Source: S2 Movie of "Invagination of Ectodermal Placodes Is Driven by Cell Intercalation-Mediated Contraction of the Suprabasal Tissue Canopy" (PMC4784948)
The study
The authors ask which cells and forces shape the early mouse molar tooth, which starts as a local thickening of the epithelium (a placode) that invaginates into the mesenchyme. They cut slices of living embryonic tooth tissue and film the response.

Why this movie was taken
It compares two cutting experiments on frontal slices (about 250 µm thick) of wild-type CD1 mouse jaws at E12.5, in culture medium. Left: a lateral cut only, which partly frees the epithelium from flanking tissue. Right: a double cut, first through the superficial (suprabasal) layers with the basal cells left intact, then a lateral cut. Cuts were made by hand with fine insulin needles and filming began with minimal delay. Dissecting microscope, greyscale, no fluorescent marker. Clocks are mm:ss, one frame every 5 s; the left clock ends at 02:20, the right at 02:45. No scale bar is visible, and no structures are labelled in the frames.

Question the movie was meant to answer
Does the shape of the epithelium change after a lateral cut, and does cutting the suprabasal layers first make any difference?

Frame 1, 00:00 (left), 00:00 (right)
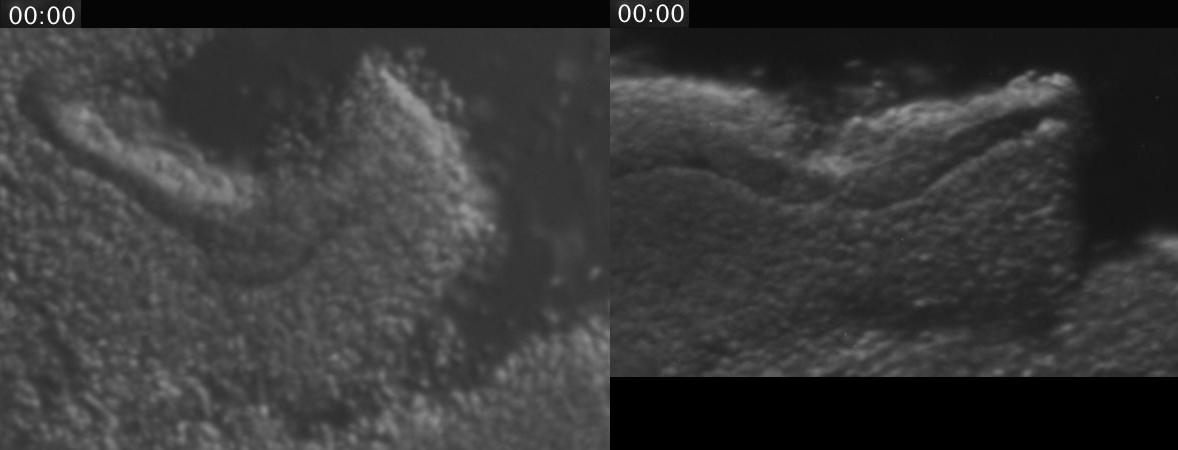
The tissue is the early molar placode, a thickened oral epithelium bending into jaw mesenchyme. Basal cells sit on the basement membrane and suprabasal cells are stacked above them, joined by cell-cell adhesions. Mesenchymal cells lie beneath and alongside. Tissues like this can hold actomyosin tension that is balanced by their surroundings, so cutting one support shows what force it was resisting. If the suprabasal layer is pulling across the placode, a lateral cut should let the freed flank swing inward, and severing that layer first should weaken the swing. If the bending force instead lies in the basal cells or mesenchyme, the superficial cut should matter little.

In both slices the epithelium already dips into granular mesenchyme. Light scatter shows a brighter superficial layer over a darker band, probably the deeper epithelium with its basal cells. The lateral cut has left a free flank beside a medium-filled gap in each. The laterally cut placode is a deep, steep-sided valley, its sides about 80° apart, while the doubly cut one is a shallow V of about 110°. In the latter, the superficial layer is notched at the bottom of the dip, probably the first cut. The darker band carries on below, but its lower edge steps slightly there and a faint oblique line rises toward the notch, so the basal layer looks spared without being certainly intact. Some recoil may have preceded filming, so the starting difference could reflect early release, the superficial cut or slice anatomy.

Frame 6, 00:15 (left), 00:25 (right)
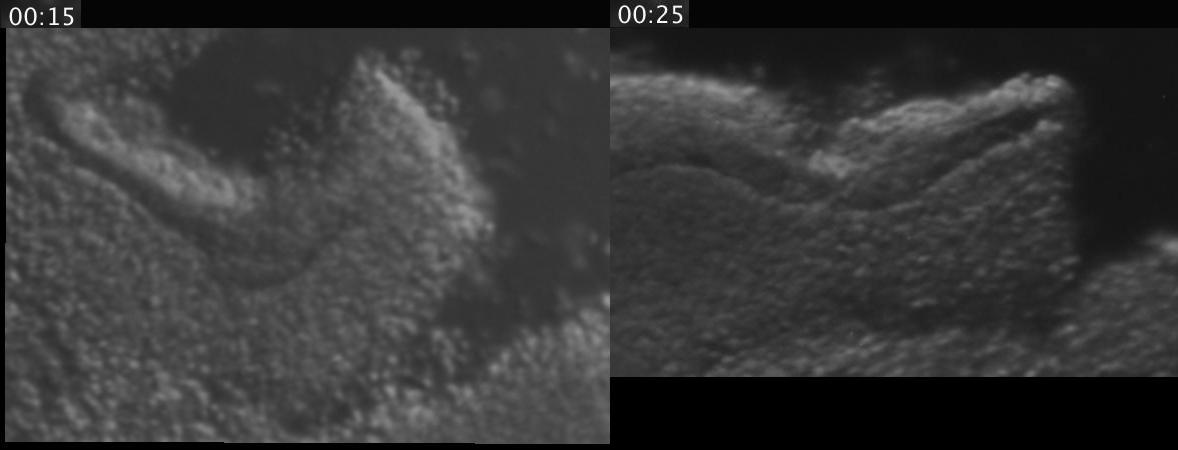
The laterally cut placode is already folding inward. Its clock shows only 15 s here, yet the free flank's crest has come about 3% closer to the rim of the opposite wall, and the angle at the valley floor has closed by about 2°. The crest moves most and the base least, so the flank pivots about the floor. The neighbouring piece also shifts toward the flank's lower face, so the cut is not simply widening at its base.

The doubly cut placode moves too, but less. In 25 s its free tip comes about 1.5% closer to the opposite shoulder and its V closes by about 1°, mostly in the first 15 s. The lateral cut gapes by about 5%, so some stored tension is being released here as well. The edges of the superficial notch do not spring apart.

Any quicker recoil was over before filming. What is left is a smooth creep, as expected when stored or active tension works against viscous cells and matrix. The larger swing where the suprabasal layer is intact is the direction expected if that layer pulls on the flanks.

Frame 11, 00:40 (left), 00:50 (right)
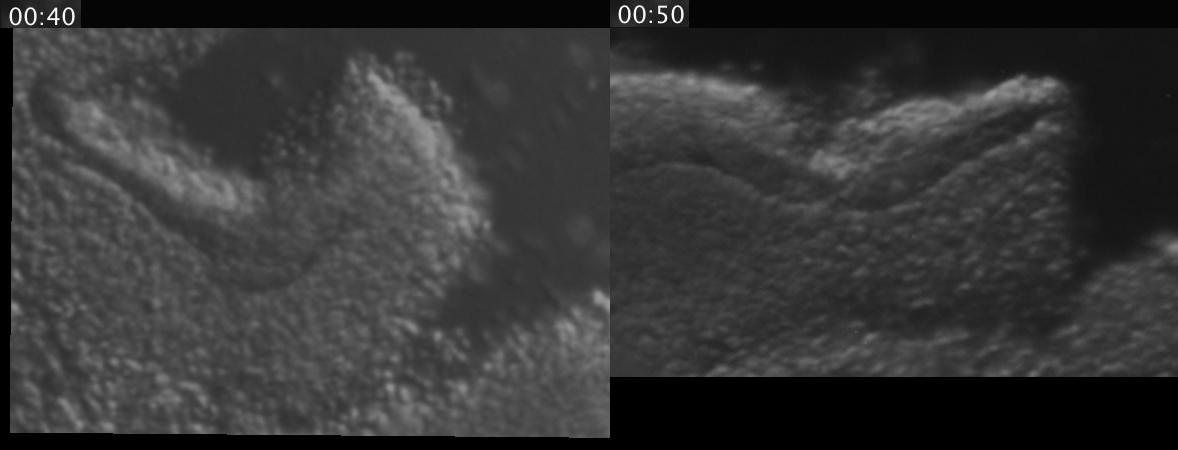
The laterally cut placode keeps folding, almost as fast as before. By 00:40 the free flank's crest is about 6.5% closer to the opposite rim than at the start and the floor angle has closed by about 5°. The crest and upper cut face travel far and the flank's base hardly moves, which is a hinge-like rotation. The opposite wall also turns inward a little relative to the mesenchyme beneath it, so both sides close over a floor that becomes slightly deeper. A creep over tens of seconds fits tissue tension working against viscous epithelium and mesenchyme, but residual elastic relaxation would look similar.

The doubly cut placode closes by only about 1.7° in 50 s. Its superficial layer is drawn from the free tip toward the dip faster than the layer below, and the dark strip between them thins at the tip. The notch edges come together by about 5%, as the two arms tilt toward each other.

The two slices now clearly diverge in amount, though not in direction. That fits suprabasal cells supplying much of the inward pull, with a smaller contribution that survives their cutting. The slices' different starting shapes keep this provisional.

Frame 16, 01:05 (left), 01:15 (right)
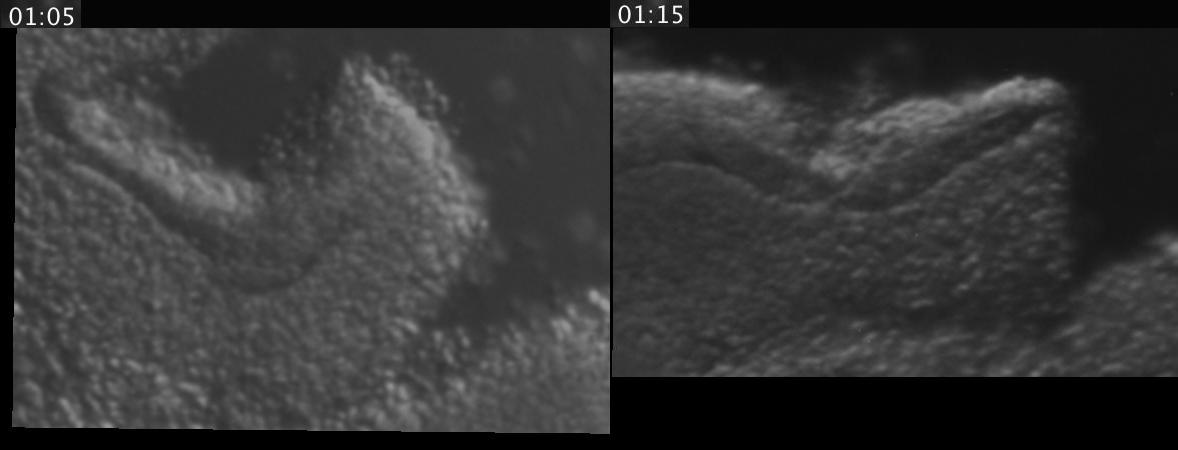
The laterally cut placode is still folding, but more slowly. Between 00:40 and 01:05 the crest gains another 2% or so, making nearly 9% since the start, and the floor angle has closed by about 6.5° in all. Its speed is about half that of the first 15 s. The tip still moves much more than the base, so the hinge-like rotation holds. The opposite wall tilts inward with its superficial layer and deeper band together, so this is a fold closing from both sides and not one flank falling over.

The doubly cut placode creeps in the same direction, its V now about 2.3° narrower than at the start. The notch edges are slightly nearer each other, and the epithelium beneath is becoming more sharply bent on the freed side.

The slowing is expected as a pull of roughly constant strength meets growing resistance from bent tissue, or as stored tension runs down. The movie does not distinguish these. The smaller bend in the doubly cut slice is compatible with suprabasal cells supplying most of the pull, but pre-filming recoil or different slice stiffness would also reduce it.

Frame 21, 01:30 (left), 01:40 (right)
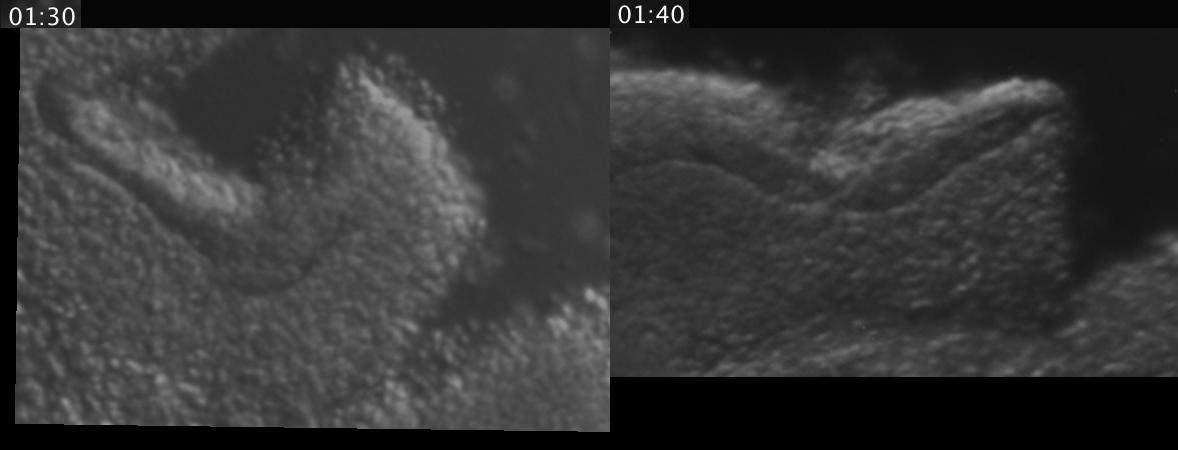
Both placodes go on creeping inward, so neither has reached a plateau. In the laterally cut slice the crest is now nearly 11% closer to the opposite rim than at the start and the floor angle is about 8° narrower. This interval adds about 2% and 1.4°, similar to or slightly less than the one before. The fold is therefore decelerating gradually and has not locked, which fits a viscoelastic tissue under lasting tension, whether that is active contraction or stored stress still relaxing.

The doubly cut placode has closed by nearly 3° in 100 s. Its superficial layer has been drawn in at the free tip and the freed arm's deeper layer is bowing more steeply. Some bending tendency thus persists after the suprabasal bridge is cut, probably from the suprabasal cells left within each arm, from basal cells, or from mesenchyme released by the lateral cut.

The filmed difference between the slices is one of extent: the slice with an uncut suprabasal layer has folded almost three times as far in angle. The larger difference in starting shape was already there when filming began.

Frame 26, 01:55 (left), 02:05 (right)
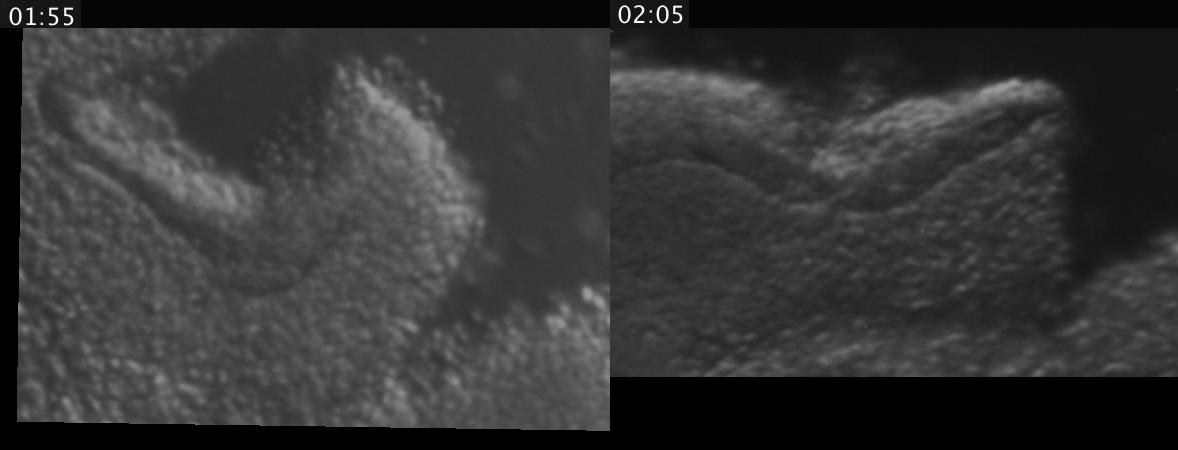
The laterally cut placode still closes slowly. The crest is now about 12% nearer the opposite rim than at the start and the floor angle about 9° narrower, with roughly 1.4% and 1° added since 01:30. This cannot be drift of the whole slice, because drift would not bring two parts of the tissue together. The opposite wall keeps its layers in order, without buckling, as it tilts inward.

Continued closing after nearly two minutes means that the freed tissue is not yet at mechanical rest. It also shows that the neighbouring tissue on the cut side is not needed to push the fold inward; if anything it had been holding the fold open. Contraction within the epithelium or stress stored in it could each drive this.

The doubly cut placode adds only about 0.4° and has closed by little more than 3° in all. The lateral cut beside it now gapes nearly a fifth wider than at the start. The mesenchyme on both sides has therefore pulled apart freely, while the fold above has deepened only a little. Without a continuous suprabasal layer, release from lateral tissue is not enough for a large fold on this timescale.

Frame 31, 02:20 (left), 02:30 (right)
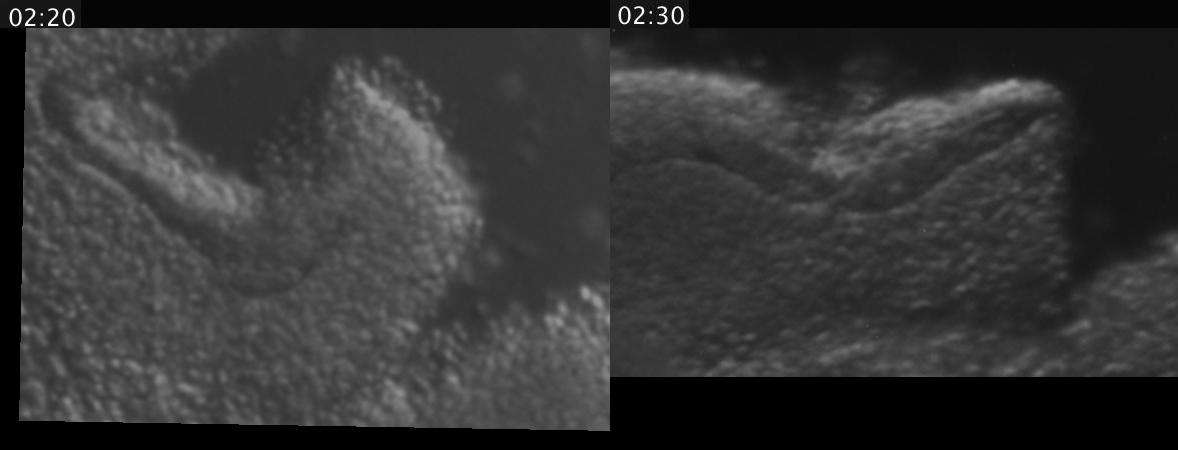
The laterally cut placode is still folding slightly when its record ends. At 02:20 the crest is about 13% closer to the opposite rim than at the start and the floor angle has closed by almost 10°. The last 25 s contribute about 1% and less than 1°, roughly a quarter of the opening speed. The slice's border shifts because the frames were aligned to keep the tissue in place, so only spacing and angles within the tissue are informative.

The doubly cut placode reaches about 3.7° of closing by 02:30. Its superficial notch remains visible, but its edges have come about 8% closer since the start. They approach because the two arms tilt inward, and nothing here shows an active wound closure, which in other epithelia typically takes many minutes to hours.

The two slices thus behave alike in direction and differ in amount, by between two and three times. That is what one expects if the suprabasal layer supplies most of the pull while a smaller pull remains elsewhere. Different slice anatomy, or recoil lost before filming, could still contribute to the difference.

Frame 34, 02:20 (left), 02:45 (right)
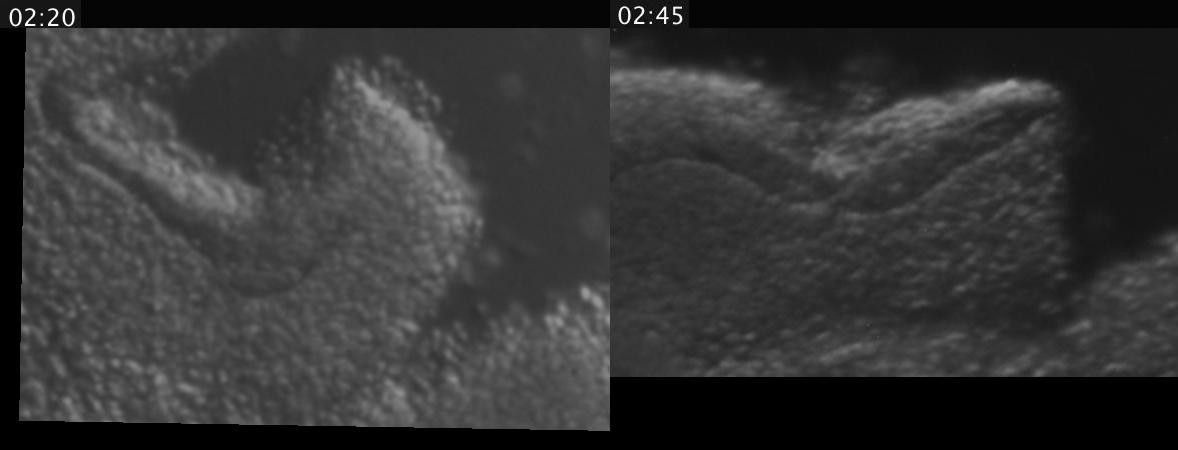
The doubly cut placode has almost come to rest, its V closing by only about 0.2° in the last 15 s. The superficial notch is still visible, with the deeper epithelium bent more sharply beneath it than at the start. An oblique line still rises from the stepped basal boundary to the notch, so a continuous basal layer is likely but not certain. The laterally cut slice adds nothing here, because its record is held at 02:20.

With its suprabasal layer severed and its flank freed, this placode has closed by a little under 4° in 02:45 and is still a shallow V. The remaining cells can bend the fold a little, but not far. That fits suprabasal cells acting as a contractile bridge between the flanks, with the lateral tissue normally resisting them. Actomyosin pulling on cell-cell adhesions is the probable engine: in the mouse incisor, epithelial myosin II supports adhesion and convergent suprabasal movement during invagination (PMC11192418).

The movie alone cannot prove this. There is one slice of each kind, much of the difference in depth predates filming, and neither the contractile machinery nor the uncut shapes are shown.

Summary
The molar placode is a layered epithelium: basal cells rest on mesenchyme, with suprabasal cells stacked above and joined across the dip. If the suprabasal cells pull, attached lateral tissue should resist them.

The laterally cut placode closes its valley throughout the record. The free flank's crest comes about 13% closer to the opposite rim and the angle at the floor narrows by almost 10°. The flank pivots about its base, while the opposite wall tilts inward by less and the valley deepens slightly. Half of the approach is complete by 00:40. The speed then falls to about a quarter of its initial value, but the fold has not stopped at 02:20. This fits epithelial pull meeting viscous and elastic resistance, though passive relaxation would look similar.

The doubly cut placode also closes, but only by a little under 4° by 02:45, and it remains a shallow V. The superficial layer is drawn from the free tip toward the dip, the notch edges come about 8% closer, and the deeper epithelium bends more sharply on the freed side. The lateral cut beside it gapes by about a fifth, so tension was released there too.

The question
The movie answers this in direction and in amount. After a lateral cut, the epithelium folds inward: compare 00:00 with 00:40 and 02:20 on the left. Cutting the suprabasal layers first reduces the filmed folding by two to three times but does not abolish it: compare 00:00 with 00:50 and 02:45 on the right. This supports suprabasal cells supplying much of the pull, with lateral tissue normally holding the fold open. Other movies of this study agree. A suprabasal cut alone gapes by about 20% in under a minute, whereas a superficial cut in thick nasal epithelium does not gape, and tooth epithelium freed from mesenchyme curls up by itself.

The limits are that much of the difference in depth is already present at 00:00, there is one slice of each kind and there is no uncut view. Slice anatomy or unfilmed recoil could contribute. Myosin activity is not shown.

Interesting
1. The laterally cut flank keeps moving, ever more slowly, for the whole 140 s. This could reflect active contraction against viscous tissue, or slow passive recoil. I am sure of the slowing, but not of its cause. Laser cuts filmed from before the cut, with and without blebbistatin, would separate them.

2. The doubly cut placode still bends a little. Suprabasal cells left within each arm, basal cells or released mesenchyme could do this. Later work proposes that molar invagination combines suprabasal contraction with basal-attached cells climbing upward and inward (PMC7217937), though that is probably too slow to explain bending in seconds. At the free tip the dark strip beneath the superficial layer thins by about 9%, mostly by 00:50, so the layers may shear past each other; tilt or focus could contribute. Membrane-labelled cells followed by confocal microscopy would test it.

3. The laterally cut flank has a rounded outer face, whereas the doubly cut face stays nearly straight. An intact suprabasal layer may bend the flank and its mesenchyme together, or mesenchymal stress may bulge outward. The contrast is clear, but hand cutting could explain it. Repeated standardized cuts, with and without mesenchyme, would tell.

